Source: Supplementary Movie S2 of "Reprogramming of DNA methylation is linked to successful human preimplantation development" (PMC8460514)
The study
The authors thaw donated, frozen human IVF embryos and stain fixed embryos for 5-methylcytosine (5mC) and its oxidised forms. They also use time-lapse imaging to sort living embryos by the timing of their early cell cycles before staining them.

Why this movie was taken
It is the second of two time-lapse experiments. The embryos were cultured from the zygote stage, tracked one by one to measure three cell cycle parameters, and later fixed and stained for 5mC and 5caC; that staining is not in the movie. No genetic change, drug or fluorescent marker is described for the filming; the images are greyscale transmitted light from a custom miniature microscope (described as modified for dark-field). One field shows a grid of square micro-wells, with letters and numbers marking columns and rows; the wells share one drop of medium under oil. Images were taken every 5 min and the movie plays at 32 frames per second. No clock or scale bar is visible in the frames supplied.

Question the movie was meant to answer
How does each embryo behave over time, when does any division occur, and how do embryos differ from one another?

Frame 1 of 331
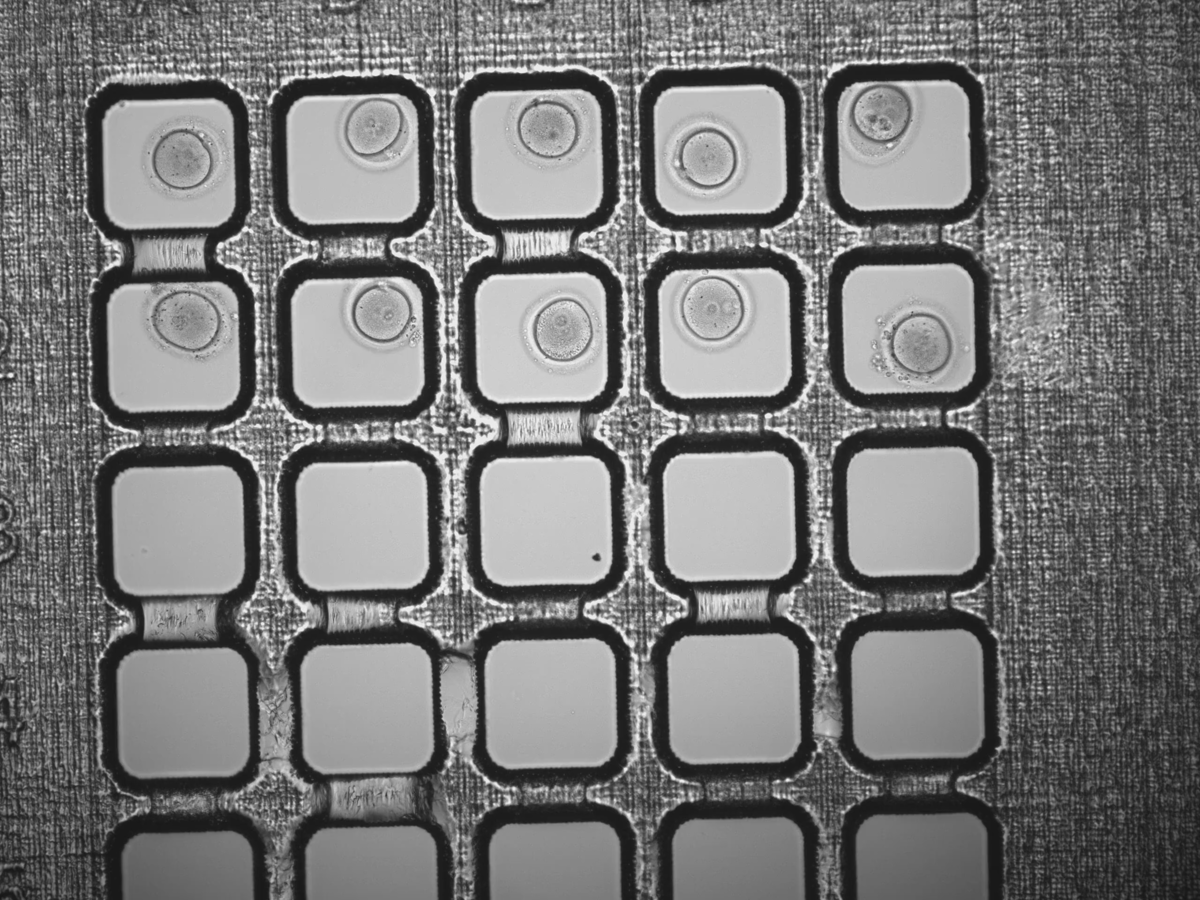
Ten human zygotes lie in separate wells, each a single large cell inside its zona pellucida, the glycoprotein coat seen as a pale ring around the cytoplasm. Shared medium lets them exchange secreted factors, while the wells keep each identity traceable.

In a fertilised egg, maternal and paternal genomes normally sit in two pronuclei, which sperm-derived centrosomes and microtubules bring together. Their envelopes then break down, the chromosomes share the first mitotic division, and cleavage splits the egg without growth. Stored maternal RNA and protein largely run these early cycles, since major activation of the human embryonic genome comes around the 4- to 8-cell stage. The filming will test how well each embryo keeps time: probably how long first cytokinesis lasts, the gap to the second division, and the synchrony of the next divisions. Methylation is read only later, after fixation.

All ten are still undivided. Several, especially in the second row, show a round central body or a close pair, consistent with apposed pronuclei before breakdown, though focus hides them in others. The embryo in the top row's last well has coarser, clustered inclusions, possibly pronuclei plus vacuoles. Granules around some zonae are probably leftover cumulus cells or sperm, so the embryos already differ at the start.

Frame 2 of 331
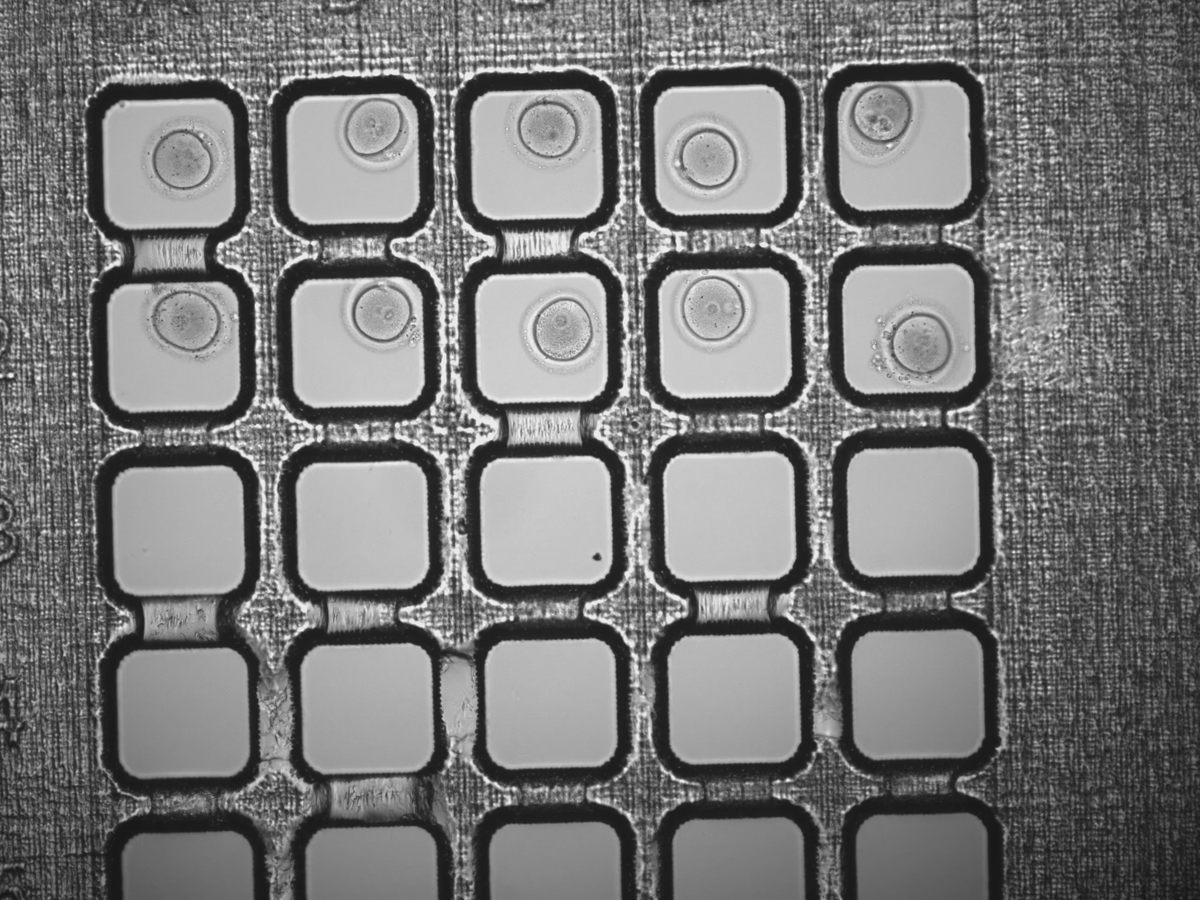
All ten embryos remain single cells over this one step, about 5 min if each movie frame is one acquisition. No zygote shows a cleavage furrow or a change in outline, and where a round central body was visible, as in the second, third and fourth embryos of the second row, it is still there and in nearly the same place. If these bodies are pronuclei, their envelopes have not yet broken down, so those zygotes are still before first mitosis.

That stillness is expected: the human one-cell stage lasts roughly a day, and the slow part, DNA replication and pronuclear positioning, is mostly invisible in transmitted light. Breakdown itself can finish within minutes to tens of minutes, so the loss of these bodies should be the first clear timing mark. Stillness this brief cannot separate a healthy zygote in interphase from an arrested one.

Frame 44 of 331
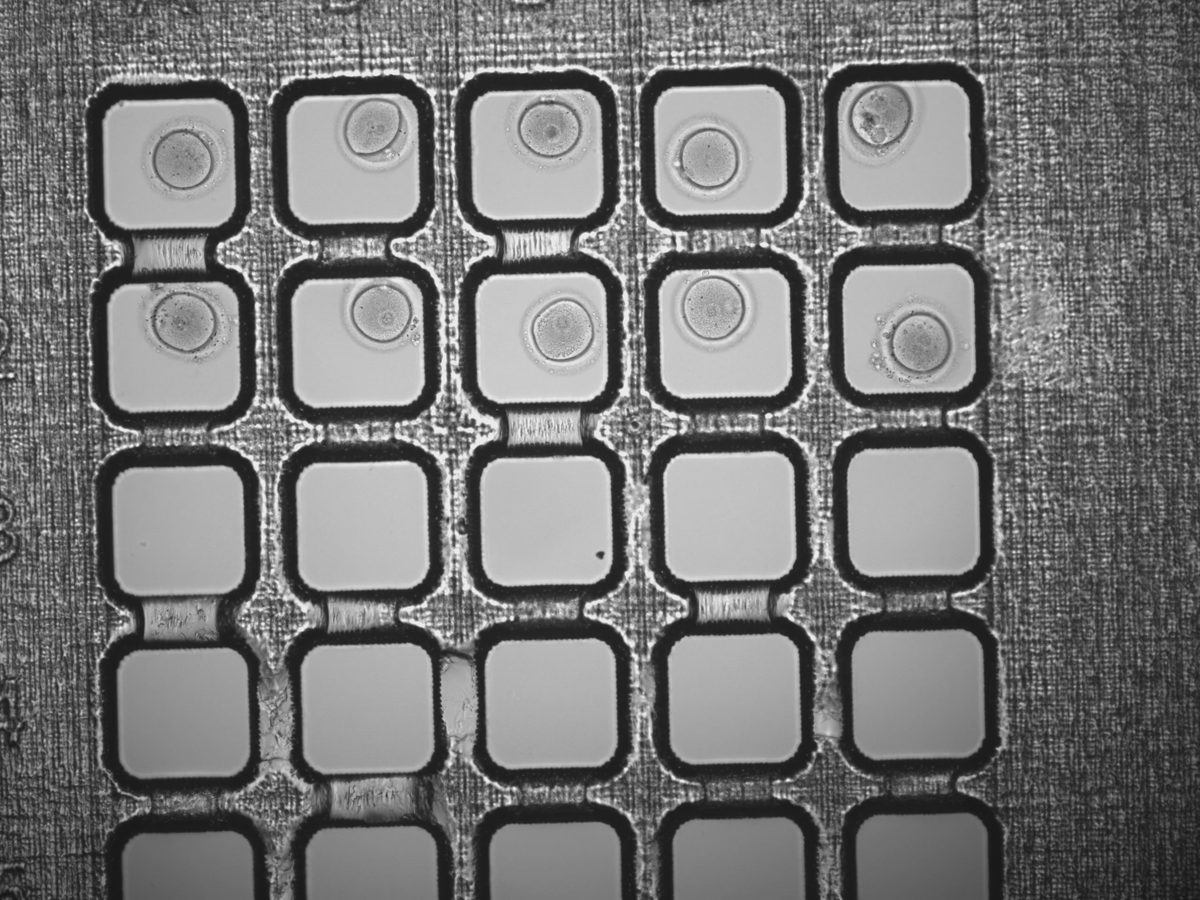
All ten embryos remain at the one-cell stage after about 3.5 h, if every movie frame is a 5 min acquisition; none forms a furrow or separate blastomeres. In the second row, the second, third and fourth zygotes keep their central bodies, which shift only slightly. If these are pronuclei, those zygotes have not entered first mitosis, and DNA replication or the wait for the mitotic kinase CDK1 to activate could be continuing unseen.

The embryos are not uniform, though. In the fourth embryo of the top row the central detail becomes harder to see, which could mean envelope breakdown or just a pronucleus leaving focus. The third top-row embryo shows a more distinct dark central spot, whose identity is uncertain. The last top-row embryo becomes slightly more oval and its inclusions stand out more, consistent with vacuoles and perhaps poor health after thawing, but not division.

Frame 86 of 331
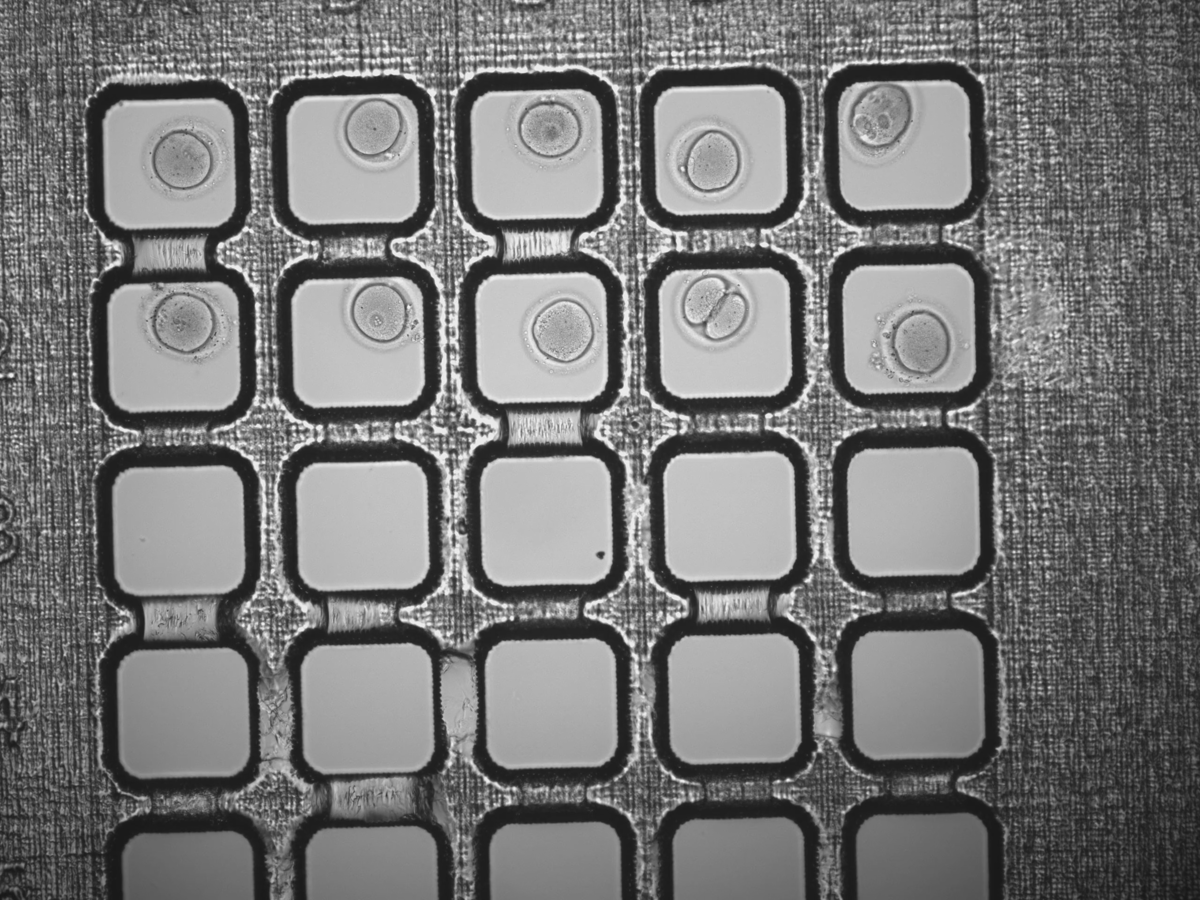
The fourth zygote of the second row completes the first division seen in the movie. Its central body fades about 20 min into the interval, a furrow cuts in about 2.5 h later, and within another 25 min two similar blastomeres lie inside the unchanged zona. Pronuclear breakdown would explain the fading, with spindle assembly and chromosome alignment filling the outward quiet; other time-lapse work finds about 2.4 h from pronuclear fading to two cells (PMC4074839). An actomyosin ring, positioned by the anaphase spindle, then probably pinched the cytoplasm, so cytokinesis is fast after a long preparation. A paler body near its edge outlasts the fading, so it is more likely a vacuole than a second pronucleus.

Others follow at their own pace. The last zygote of that row loses its paired central bodies about 2.5 h into the interval, and the second top-row and third second-row zygotes lose theirs near the end, all consistent with entry into mitosis; the second of that row still keeps its own. In the fourth top-row zygote a faint central ring remains for at least 2 h, so its earlier loss of detail was probably focus. Its surface then flattens away from the zona beside a small body, probably a polar body, without a furrow. The last top-row embryo shows larger, clearer vacuole-like compartments but no furrow, perhaps reflecting poor health after thawing.

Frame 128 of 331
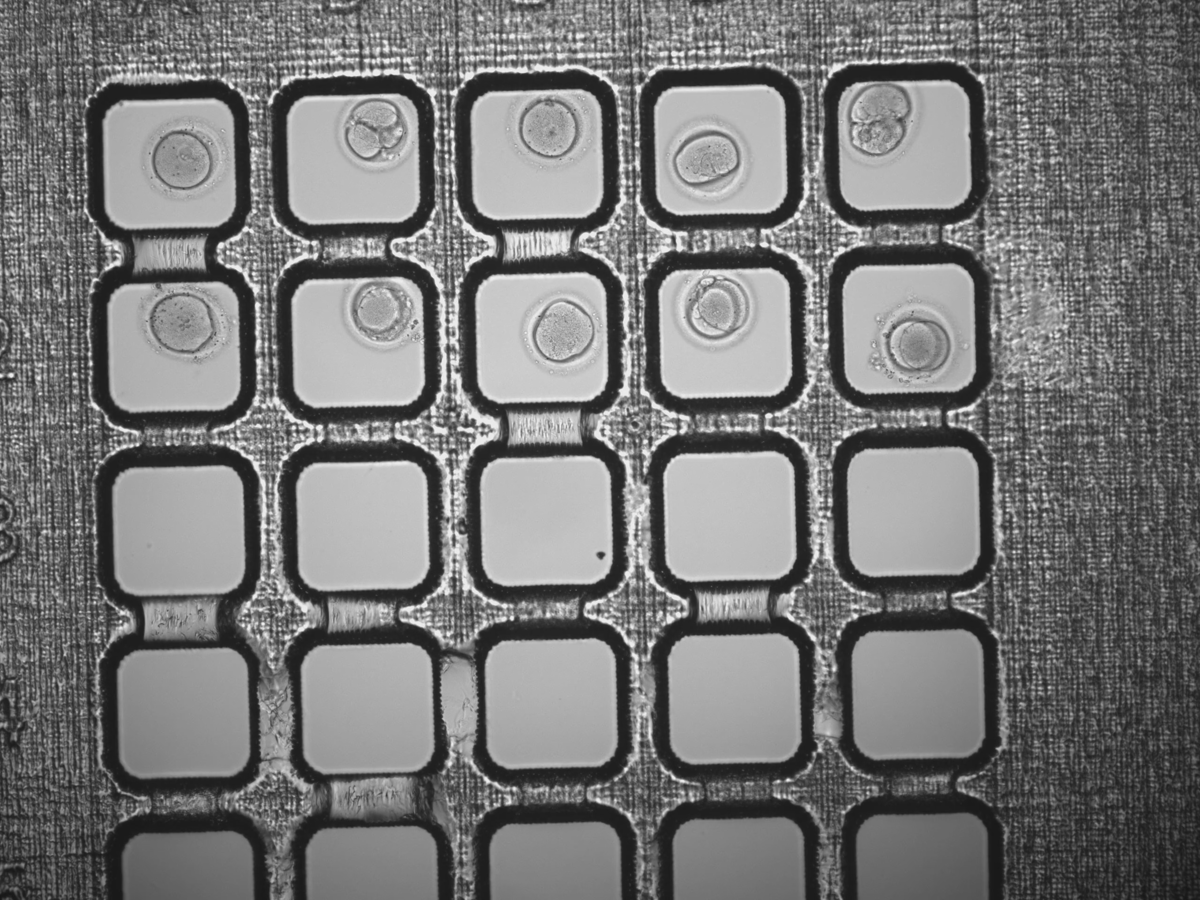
First cleavage now spreads through the group, but unevenly. The last zygote of the second row divides most cleanly: about 2.5 h after losing its pronuclei it turns oval, then forms two overlapping blastomeres within 10 min. The second top-row zygote ruffles after its pronuclei go, furrows, and breaks into lobes and fragments within about 25 min; most fragments are gone an hour later, leaving about three large profiles. That is consistent with direct division into more than two cells, perhaps from a multipolar spindle. The last top-row embryo cleaves near the end, its vacuoles mostly in one half, so vacuoles did not block cytokinesis.

In the second row, the second zygote loses its central body early, then about 2.4 h later contracts into a round core inside a fragment-rimmed surface, probably the start of cleavage. The earlier two-cell embryo has not fused back: its blastomeres have turned to overlap along the viewing axis, and small fragments collect beside them. In the fourth top-row embryo small rounded bodies, probably polar bodies or blebs, slide across the cell, but no furrow forms. The third second-row zygote only deforms, about 3.5 h after losing its central body, so its mitosis may be delayed.

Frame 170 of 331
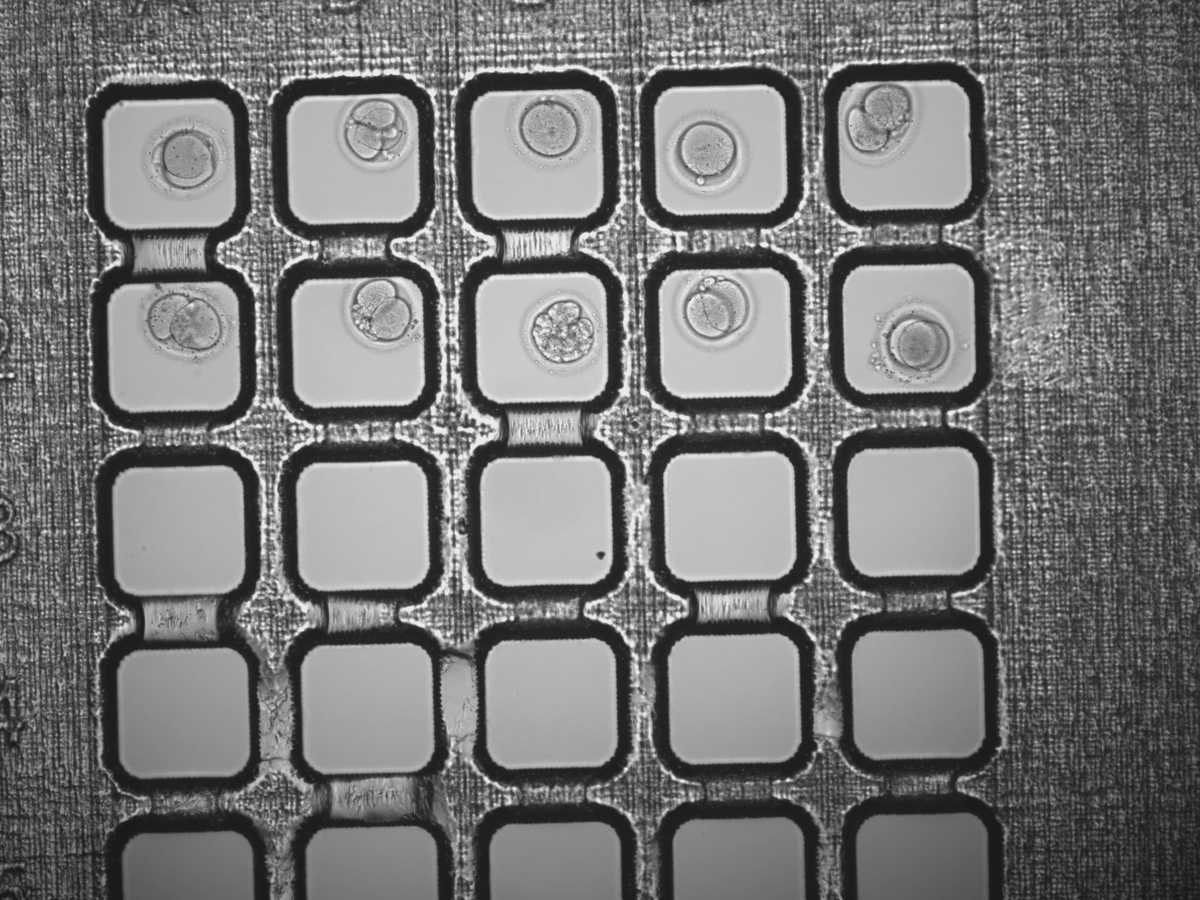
The third zygote of the second row attempts its delayed cleavage but breaks into many small compartments instead of two blastomeres. About 4.5 h after it lost its central body, its surface ruffles, and over the next 2 h furrows or fragments fill the zona. A multipolar spindle or disordered cortical actomyosin could cause this; the frames cannot show which pieces hold nuclei.

Its neighbours manage more orderly first divisions. The second zygote of that row resolves its irregular surface into two main blastomeres plus fragments, and the first, nearly 3 h after its central bodies lose their outline, cleaves into two within about 15 min. The first top-row zygote loses its pronuclei about 55 min into the interval and becomes angular. In the last 10 min, some 2.5 h after that loss, a round core draws in from an outer rim, as in the second zygote of the second row when its cleavage began, so cytokinesis is probably starting. In the vacuolated embryo a cluster of fragments disappears beside the vacuole-poor blastomere, which then fills with vesicle-like bodies, perhaps by reabsorption.

The fourth top-row embryo rounds up again with a small bright body beside it, still without a furrow. The third remains uncleaved with its dark central spot after about 14 h, suggesting delay or arrest.

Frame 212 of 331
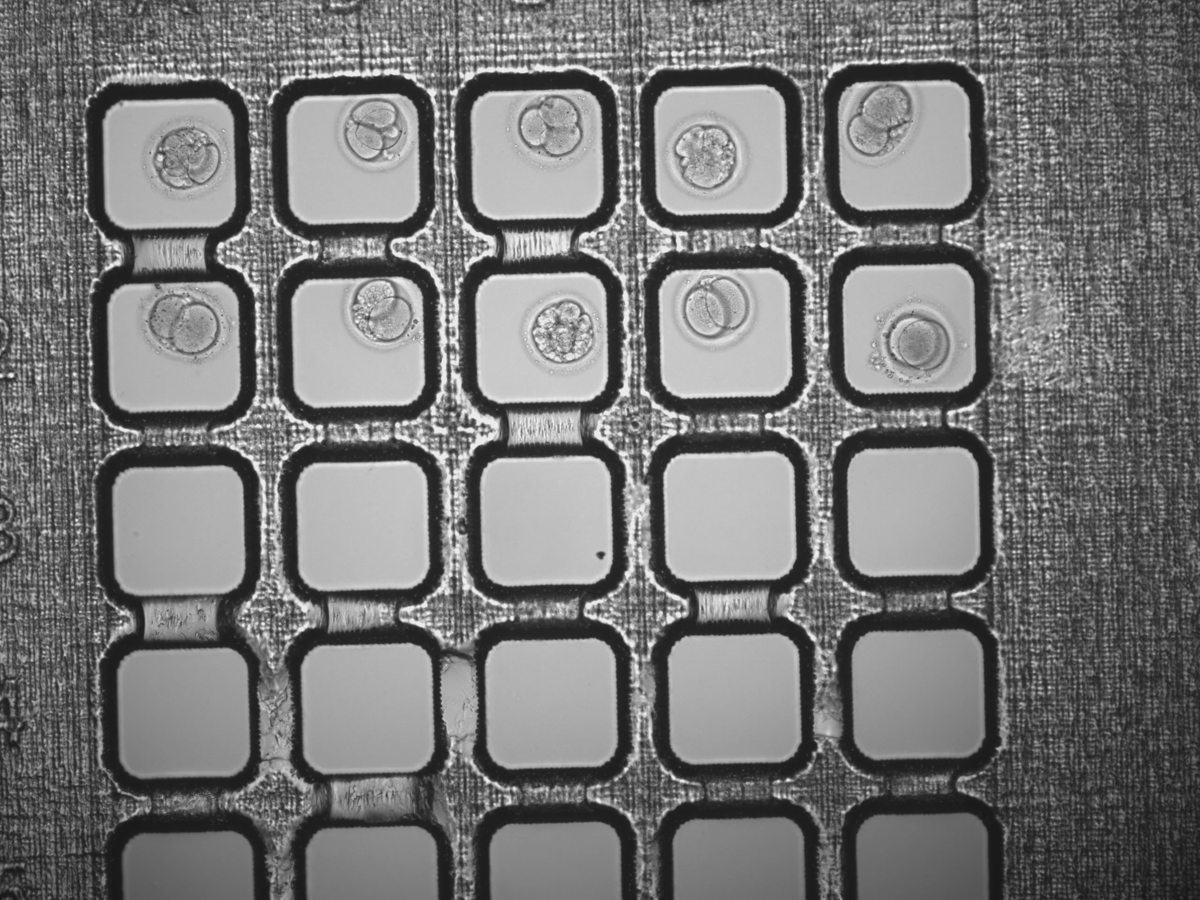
The three late embryos in the top row now cleave, but none gives a simple pair of equal blastomeres. The third, which I thought might be arrested, was only slow. At about 15 h one furrow splits it into a small and a large cell within 10 min; about 35 min later the large one furrows again, giving three similar smooth cells. That gap is far too short for another round of DNA replication, so both furrows probably belong to one abnormal mitosis, perhaps on a tripolar spindle; direct division of human zygotes into three is known from other time-lapse work (PMC5575028). A large anucleate fragment could look similar.

The first carries its cleavage through as fragmentation: the rim around its core breaks into compartments within 15 min, and over the next hour or two one clear blastomere emerges beside many fragments. The fourth stays round until late, then furrows into two main lobes while its surface breaks into small compartments within about an hour, consistent with failed cortical control. By contrast, the earliest divider remains two-celled after about 11 h, and the last second-row embryo keeps its two overlapping blastomeres. Both are compatible with a normal second cycle, and the earliest divider's fragments are now less evident through resorption or rotation.

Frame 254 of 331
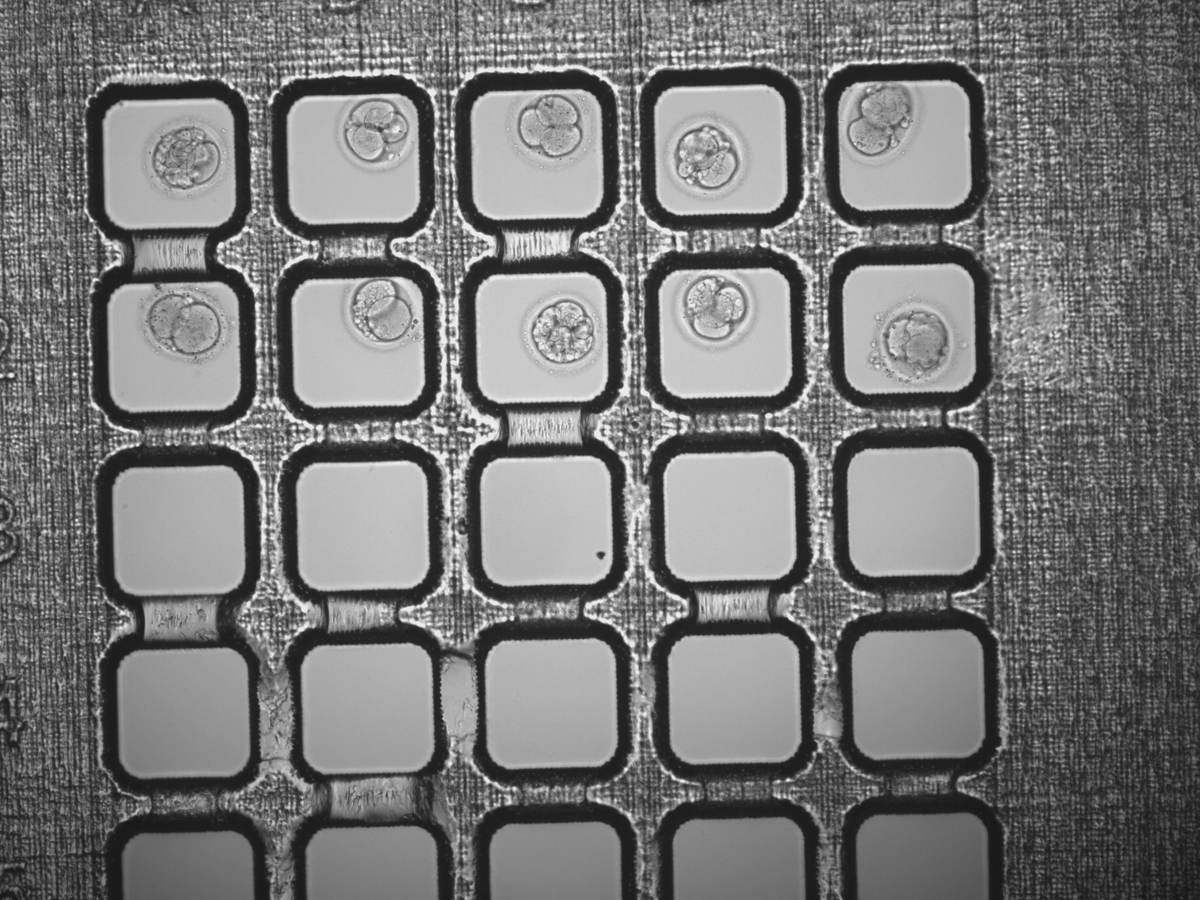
Three embryos now start second divisions. In the fourth embryo of the second row, first to cleave, one blastomere furrows about 40 min into the interval and divides within about 20 min, 11.5 to 12 h after first cleavage. That spacing fits human embryos in other work, where the second cycle averages about 10 h with wide spread (PMC4074839), leaving time for DNA replication and a second mitosis run largely on maternal stores. About an hour later its sister ruffles, fills briefly with bubble-like blebs, then shows two overlapping outlines, so a fourth cell is probable though partly hidden.

The second top-row embryo follows about 11 h after its first cleavage: the large blastomere overlying the other two narrows into a dumbbell, and within about 15 min smaller rounded cells replace it. It therefore now holds at least four cells, and its irregular first cleavage left at least this blastomere able to cycle. The last second-row embryo keeps two overlapping blastomeres until the final 10 min, when its surface ruffles and creases, probably second cleavage starting some 12 h after the first.

The vacuolated embryo only shifts its lobes, without a new furrow. The fourth top-row embryo resolves its many compartments into two large blastomeres beside fragments, so cytokinesis was disordered rather than abortive. The third top-row embryo keeps three large profiles, consistent with direct three-way cleavage.

